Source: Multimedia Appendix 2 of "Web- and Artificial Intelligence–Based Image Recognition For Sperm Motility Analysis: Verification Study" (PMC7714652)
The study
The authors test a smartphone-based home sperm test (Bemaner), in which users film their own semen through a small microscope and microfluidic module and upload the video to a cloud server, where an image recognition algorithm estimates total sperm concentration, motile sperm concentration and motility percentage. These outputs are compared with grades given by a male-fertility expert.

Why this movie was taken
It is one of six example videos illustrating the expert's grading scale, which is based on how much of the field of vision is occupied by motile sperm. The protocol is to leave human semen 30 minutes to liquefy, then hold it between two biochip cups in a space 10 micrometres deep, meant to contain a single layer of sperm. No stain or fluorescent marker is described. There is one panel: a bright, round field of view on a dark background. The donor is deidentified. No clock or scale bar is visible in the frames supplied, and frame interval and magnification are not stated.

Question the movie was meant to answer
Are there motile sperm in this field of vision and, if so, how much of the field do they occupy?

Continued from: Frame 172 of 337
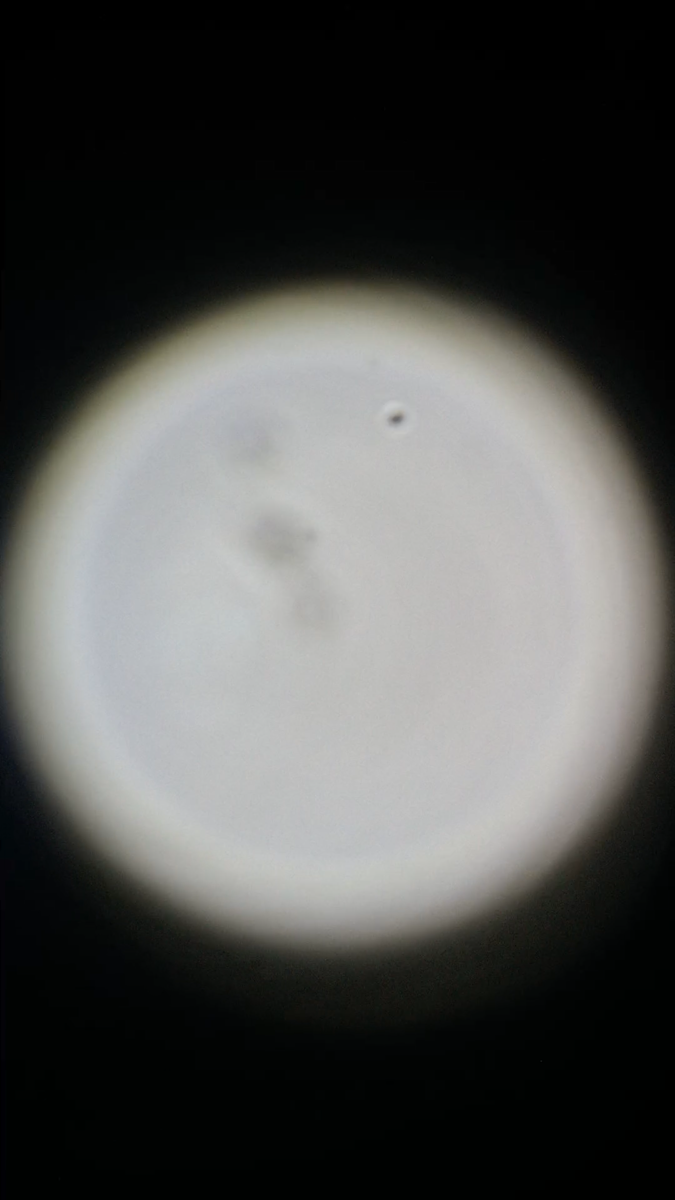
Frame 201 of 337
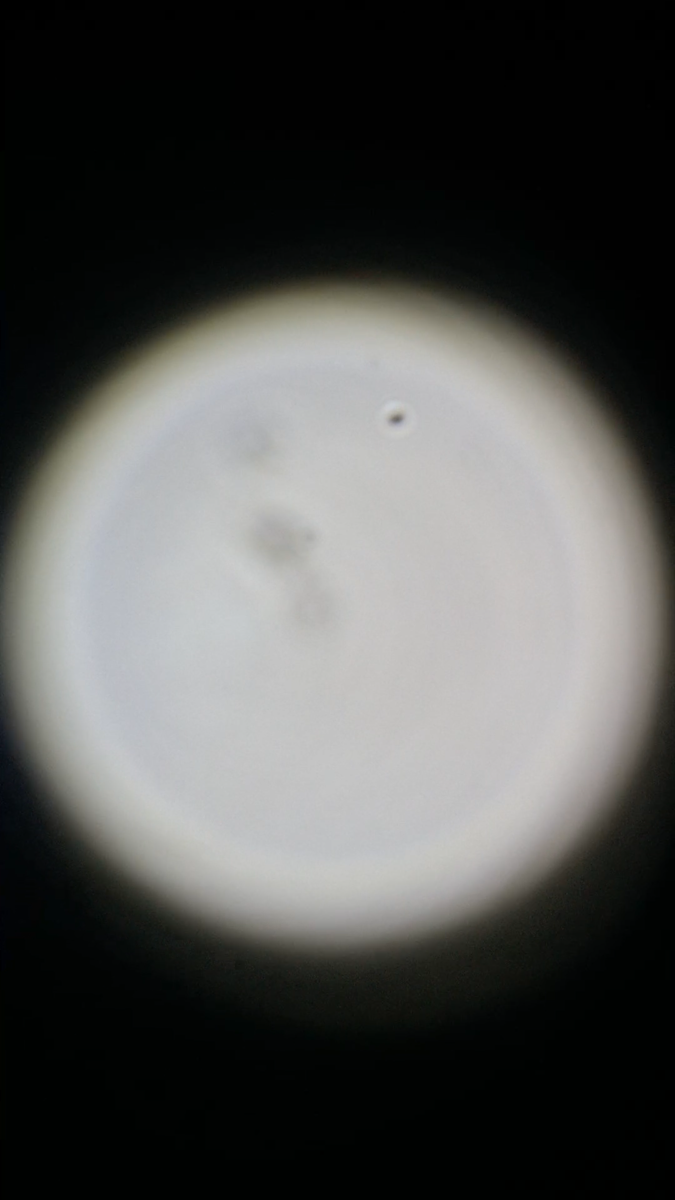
No sperm swims through or enters the field over these 29 frames (about 1 s at a guessed 30 frames per second), so motile sperm still occupy none of the view.

How much this emptiness means depends on the volume sampled. Sperm heads in companion films serve as a ruler: taking them as about 5 µm long, the bright field is roughly half a millimetre wide and, at 10 µm deep, holds about 2 nL. Semen at the WHO lower reference of about 16 million sperm per mL would then average some 30 sperm here, perhaps a dozen of them motile. Chance alone would almost never empty such a field if the semen were evenly mixed, the chip filled and the layer in focus. Under those conditions the sample is very poor in sperm; without them, the field grades only itself and is weak evidence for azoospermia.

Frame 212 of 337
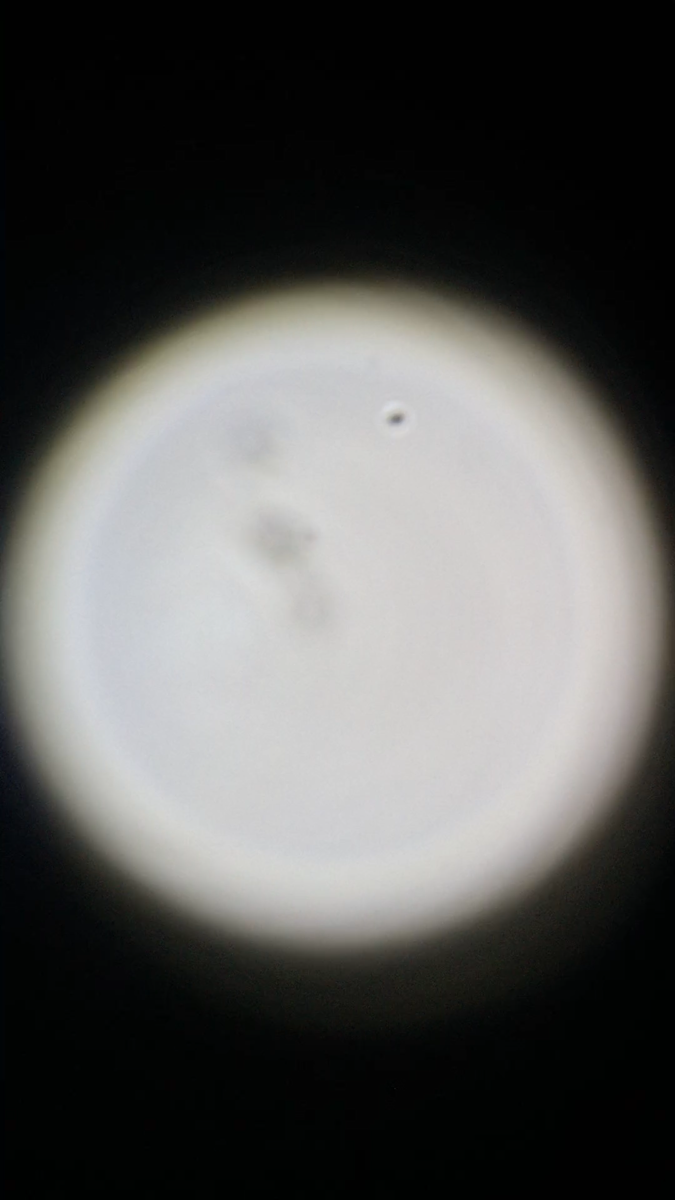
No sperm swims in or enters the field over these 11 frames (about 0.4 s at a guessed 30 frames per second), and motile sperm still occupy none of the view. The brightening reaches the whole field at once, so it is camera exposure and not cell activity.

Waiting also enlarges the sample, because motile sperm swim in from outside. At the pace of the fastest sperm followed in the grade 1 film, a swimmer could by now have crossed about a third of the field's width. If all swimmers went that fast, in all directions, about half as many again should have entered as were there at the start. None has. In a low-normal sample that was properly loaded and focused, both the resident and the arriving swimmers would have to be missing, so chance is an unlikely explanation. Uneven mixing, poor filling or bad focus still are possible ones.

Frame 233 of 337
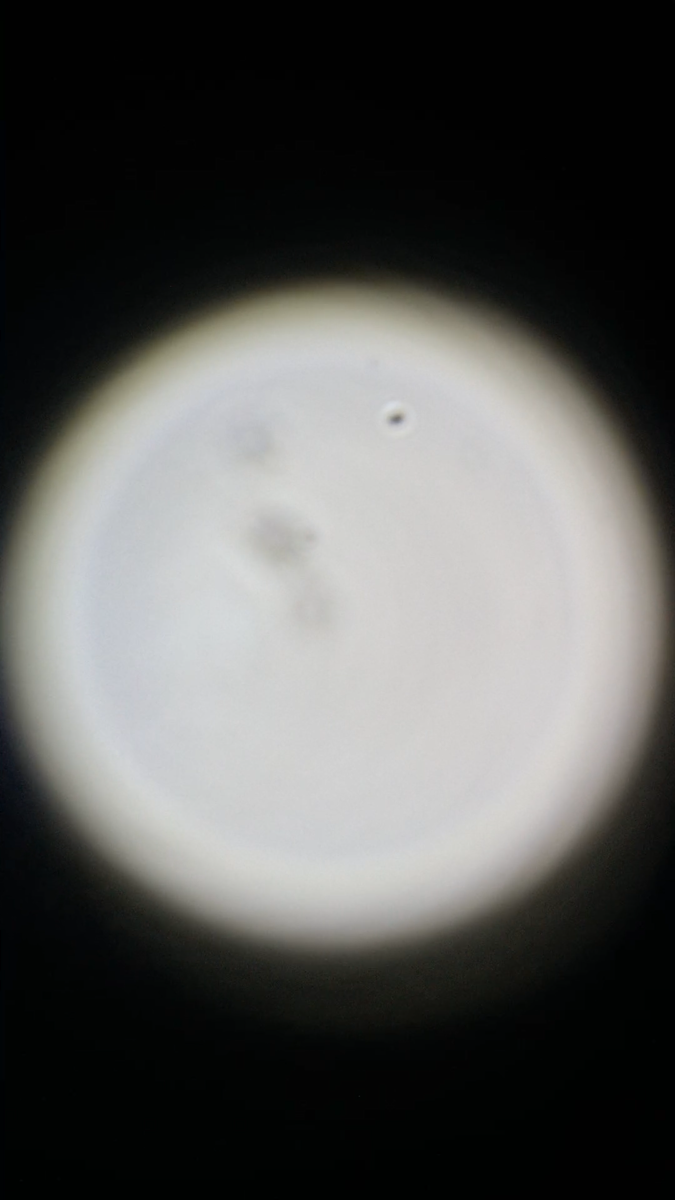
No sperm swims in or enters the field over these 21 frames (about 0.7 s at a guessed 30 frames per second), so motile sperm still occupy none of the view. The faint speck near the field edge does not move either. It is too blurred to identify: dirt is likely, and if it were a cell it would be an immotile one.

The passing time tests some kinds of motility better than others. Progressive sperm swim in from outside, so a longer wait tests a wider area. Non-progressive sperm, whose tails beat without carrying them forward, stay where they are, so only those already in view could be seen. The previous note's estimate of arrivals therefore applies to progressive sperm only. The evidence is stronger against progressive swimmers nearby than against twitching cells just outside the field.

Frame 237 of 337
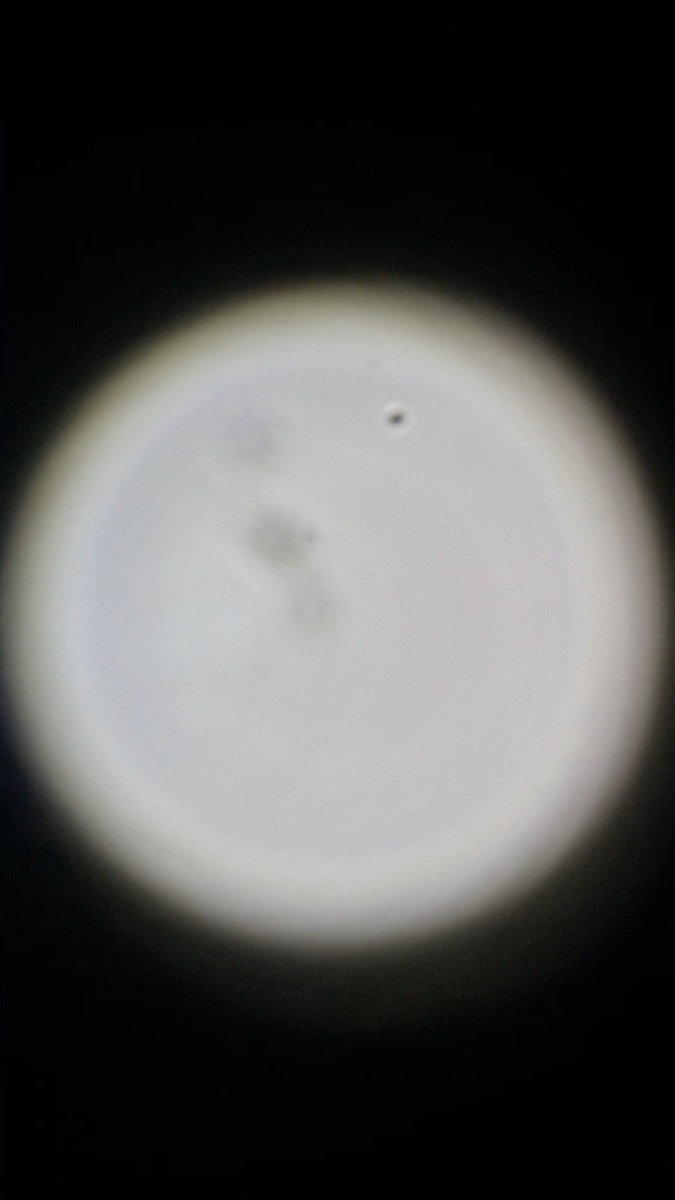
No sperm swims in or enters the field over these four frames, so motile sperm still occupy none of the view. At a guessed 30 frames per second this is about 0.13 s, time for one to three flagellar beats or about 3 µm of travel at 25 µm/s, so it adds little by itself. The abrupt dimming affects the whole field within one frame and reflects camera exposure, so it does not mean that cells left or lost contrast.

Over the roughly 7.9 s so far, the longer record carries the weight. A sperm keeping the pace of the fastest one followed in the grade 1 sample would have travelled about 40 head lengths, well over a third of the field's width. Even one that merely beat in place would have completed dozens of strokes, and neither kind of movement has appeared.

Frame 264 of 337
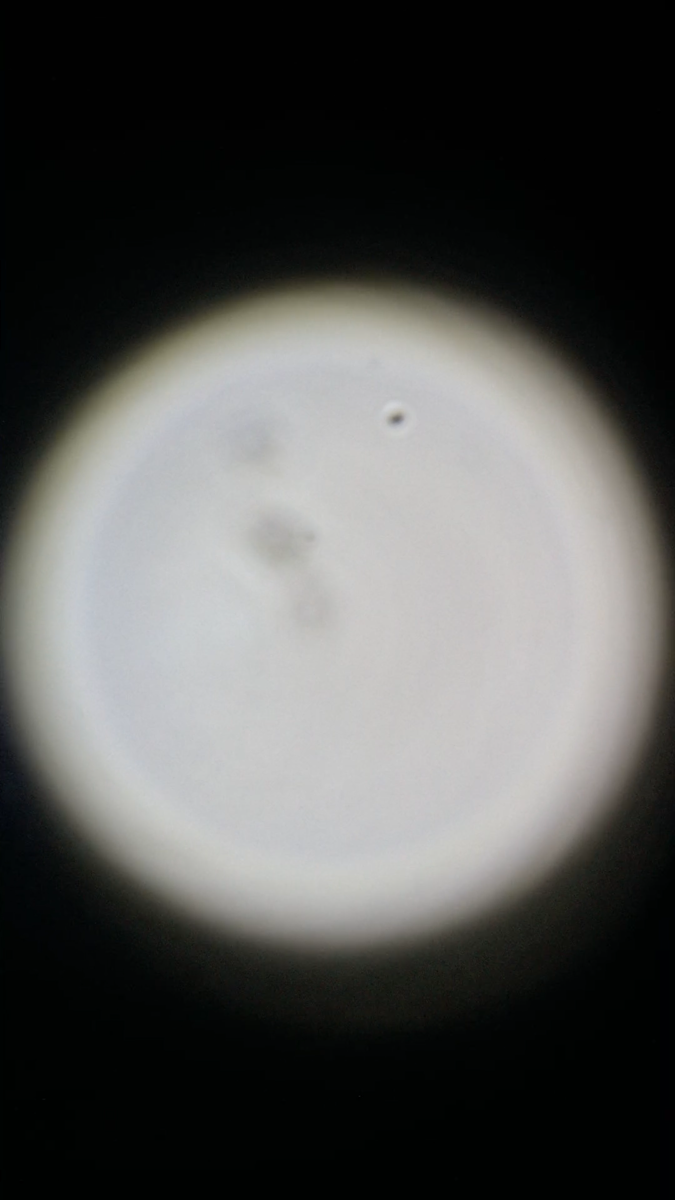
No sperm swims in or enters the field over these 27 frames (about 0.9 s at a guessed 30 frames per second), so motile sperm still occupy none of the view.

Focus on the sperm layer limits how far this can be taken. The sharp dirt looks equally crisp in films where sperm are in focus and in this one, where no cell is seen, so its sharpness cannot tell whether the layer is in focus. Swimmers are robust to moderate blur: in the grade 1 film they remain detectable as moving smudges when that film is blurred by about a head length, and no such smudge moves here. The absence of swimmers therefore stands unless the layer is grossly out of focus, while faint immotile sperm could be missed much more easily.

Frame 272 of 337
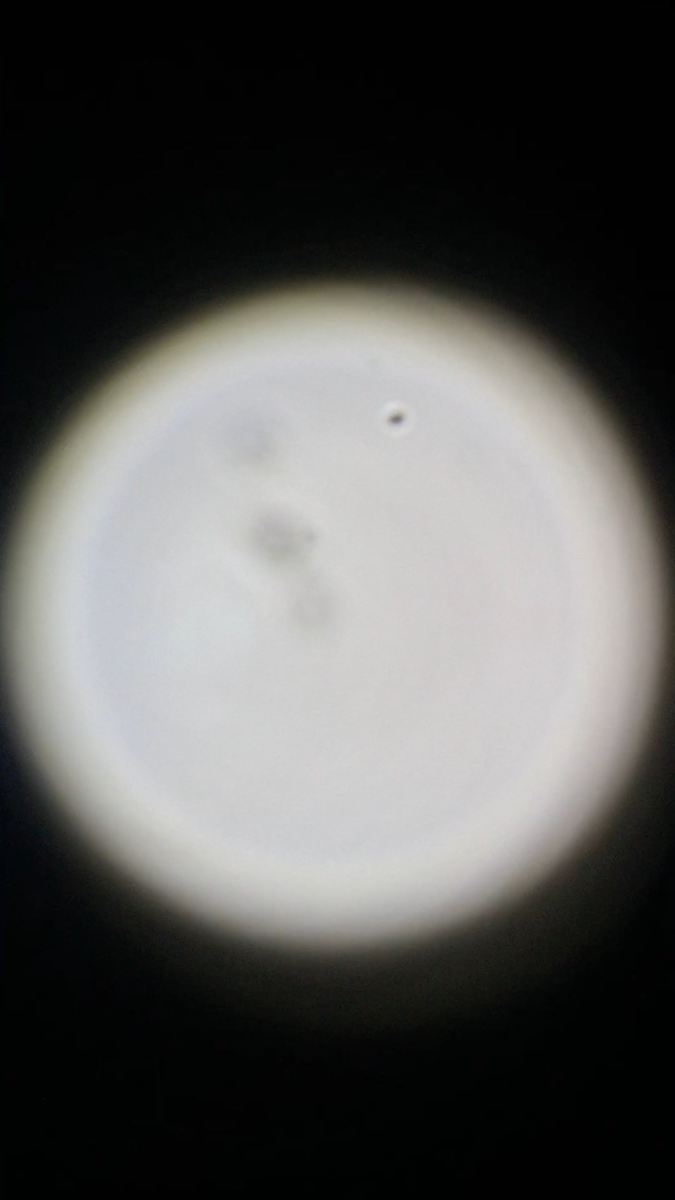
No sperm swims in or enters the field over these eight frames (about 0.3 s at a guessed 30 frames per second), so motile sperm still occupy none of the view. That is time for a few flagellar beats or roughly 7 µm of travel at 25 µm/s, so it adds little to the longer stillness. The sudden brightening and partial return affect the whole field, as camera exposure would.

Other residents of semen are missing too. Semen usually carries round cells and fine particles, and the grade 1 film shows a round cell drifting slowly past many small particles. Here nothing of the kind floats, drifts or jiggles. Lack of sperm alone would not remove these bodies, so their absence points towards a clean or unfilled patch, or a layer out of focus, at least as much as towards a failure of sperm production.

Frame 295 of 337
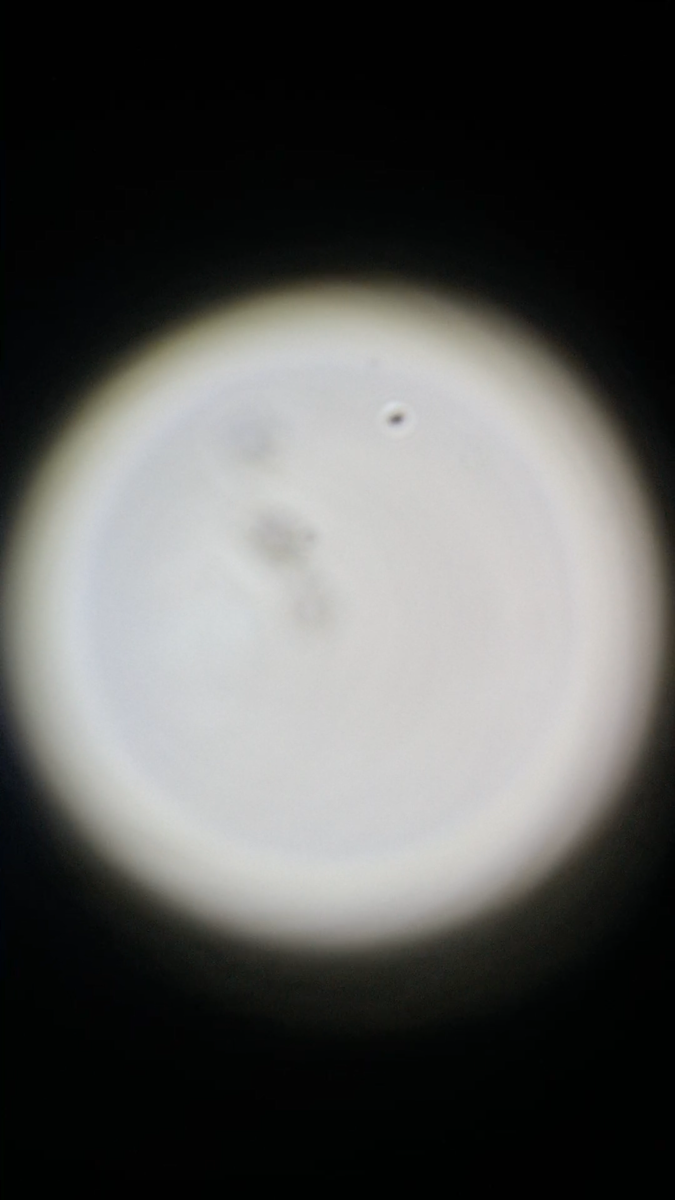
No sperm swims in or enters the field over these 23 frames (about 0.8 s at a guessed 30 frames per second), so motile sperm still occupy none of the view.

Temperature is one factor in the beat rates used so far. Figures of 10 to 20 beats per second suit sperm near body temperature, but a home chip is probably at room temperature. Cooling slows dynein's ATP turnover, so beating and swimming may be considerably slower. It does not normally stop healthy sperm, though. The grade 1 yardstick partly sidesteps the problem, since those sperm were filmed on the same kind of device. Over the roughly 9.8 s so far, even a sperm slowed to 10 µm/s would travel nearly 100 µm, some 20 head lengths, and a beating tail would complete dozens of strokes. Cool, sluggish swimmers are therefore an unlikely explanation for this stillness.

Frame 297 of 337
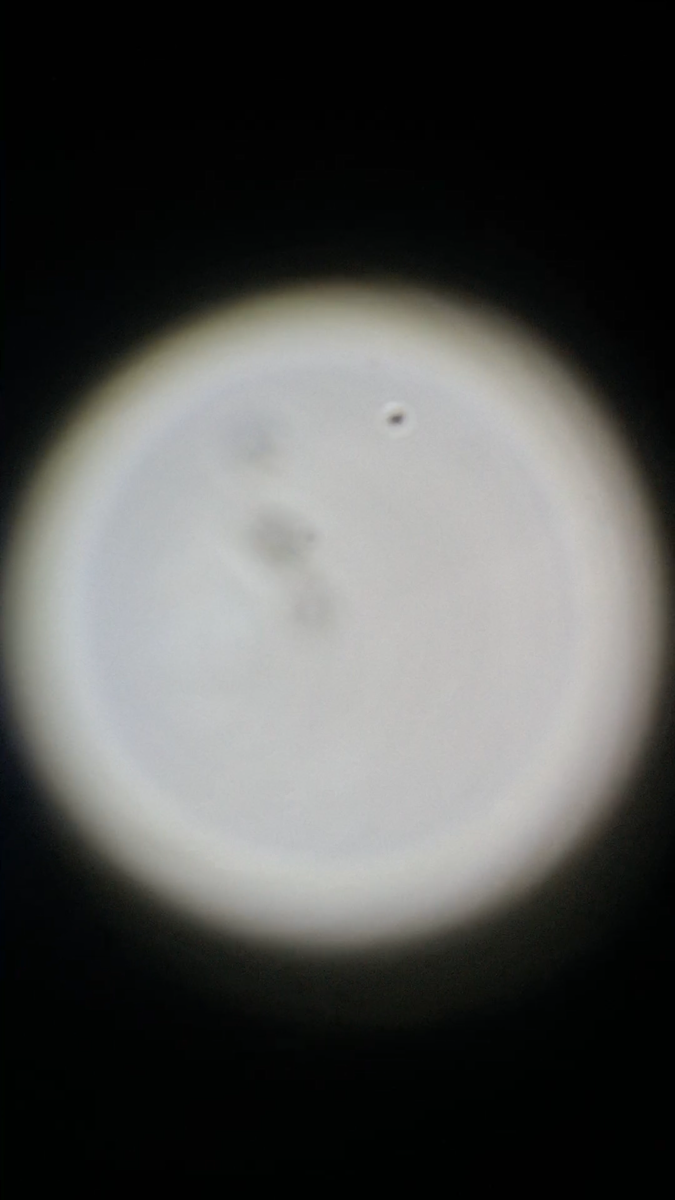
No sperm swims in or enters the field over these two frames, so motile sperm still occupy none of the view. At a guessed 30 frames per second this is about 0.07 s. At the slower room-temperature rates, a flagellum might complete less than one beat and a sperm at 10 µm/s would advance under 1 µm. Even a healthy sperm could therefore look almost still here, and the evidence against motility continues to rest on the longer record.

The dimming reaches the whole field, so it reflects camera exposure and does not show cells arriving or leaving. Nothing here separates a sperm-poor ejaculate from a poorly filled chip or a layer out of focus.

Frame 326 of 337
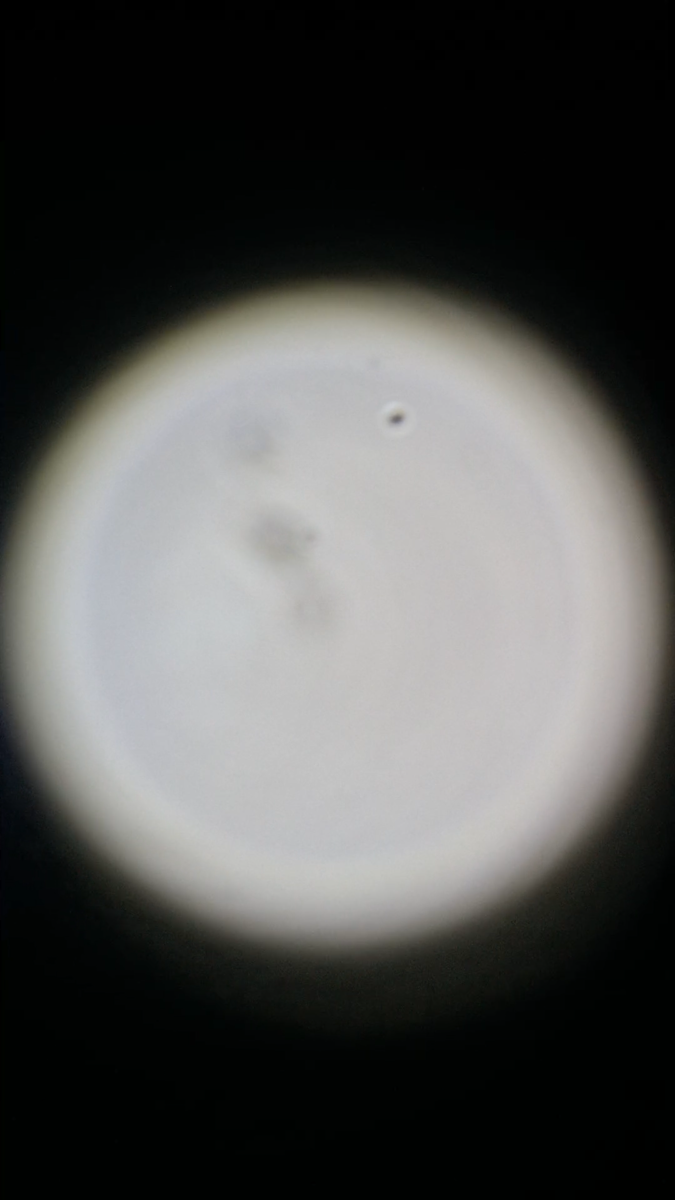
No sperm swims in or enters the field over these 29 frames (about 1 s at a guessed 30 frames per second), so motile sperm still occupy none of the view. A sperm as fast as the quickest followed in the grade 1 sample would have moved about five head lengths. The speck near the field edge does not move.

Dead sperm and sperm with idle axonemes are harder to exclude than swimmers. They give no movement to catch the eye, so they must be recognised by a head or tail, and in a badly focused layer those could fade into the background. Severe asthenozoospermia therefore cannot be set aside. Swimming cells are easier to detect because even a faint blur stands out when it moves. After roughly 10.8 s without one, the absence of visible motility remains firmer than any conclusion about total sperm number.

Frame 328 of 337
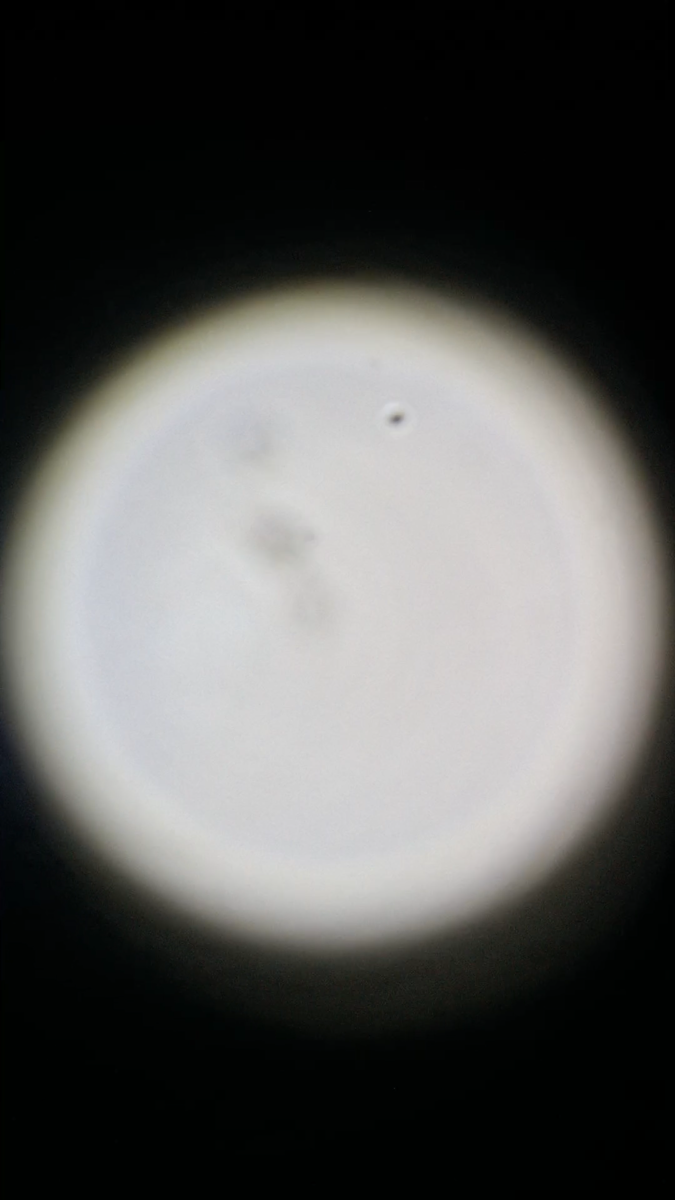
No sperm swims in or enters the field over these two frames, so motile sperm still occupy none of the view. At a guessed 30 frames per second this is about 0.07 s, one flagellar beat at most, so it adds almost nothing to the longer record. The brightening reaches the whole field, as camera exposure would, so no cell has left focus.

Incomplete liquefaction is one cause of stillness not yet considered. Uncut semenogelin gel entraps sperm, and parts of semenogelin themselves inhibit motility (PMC7523691), so trapped living sperm need not twitch. They would still be present as heads, however, and no head is visible. Trapping is therefore an unlikely explanation if the layer is in focus, although a sperm-free patch of gel would look just like this.

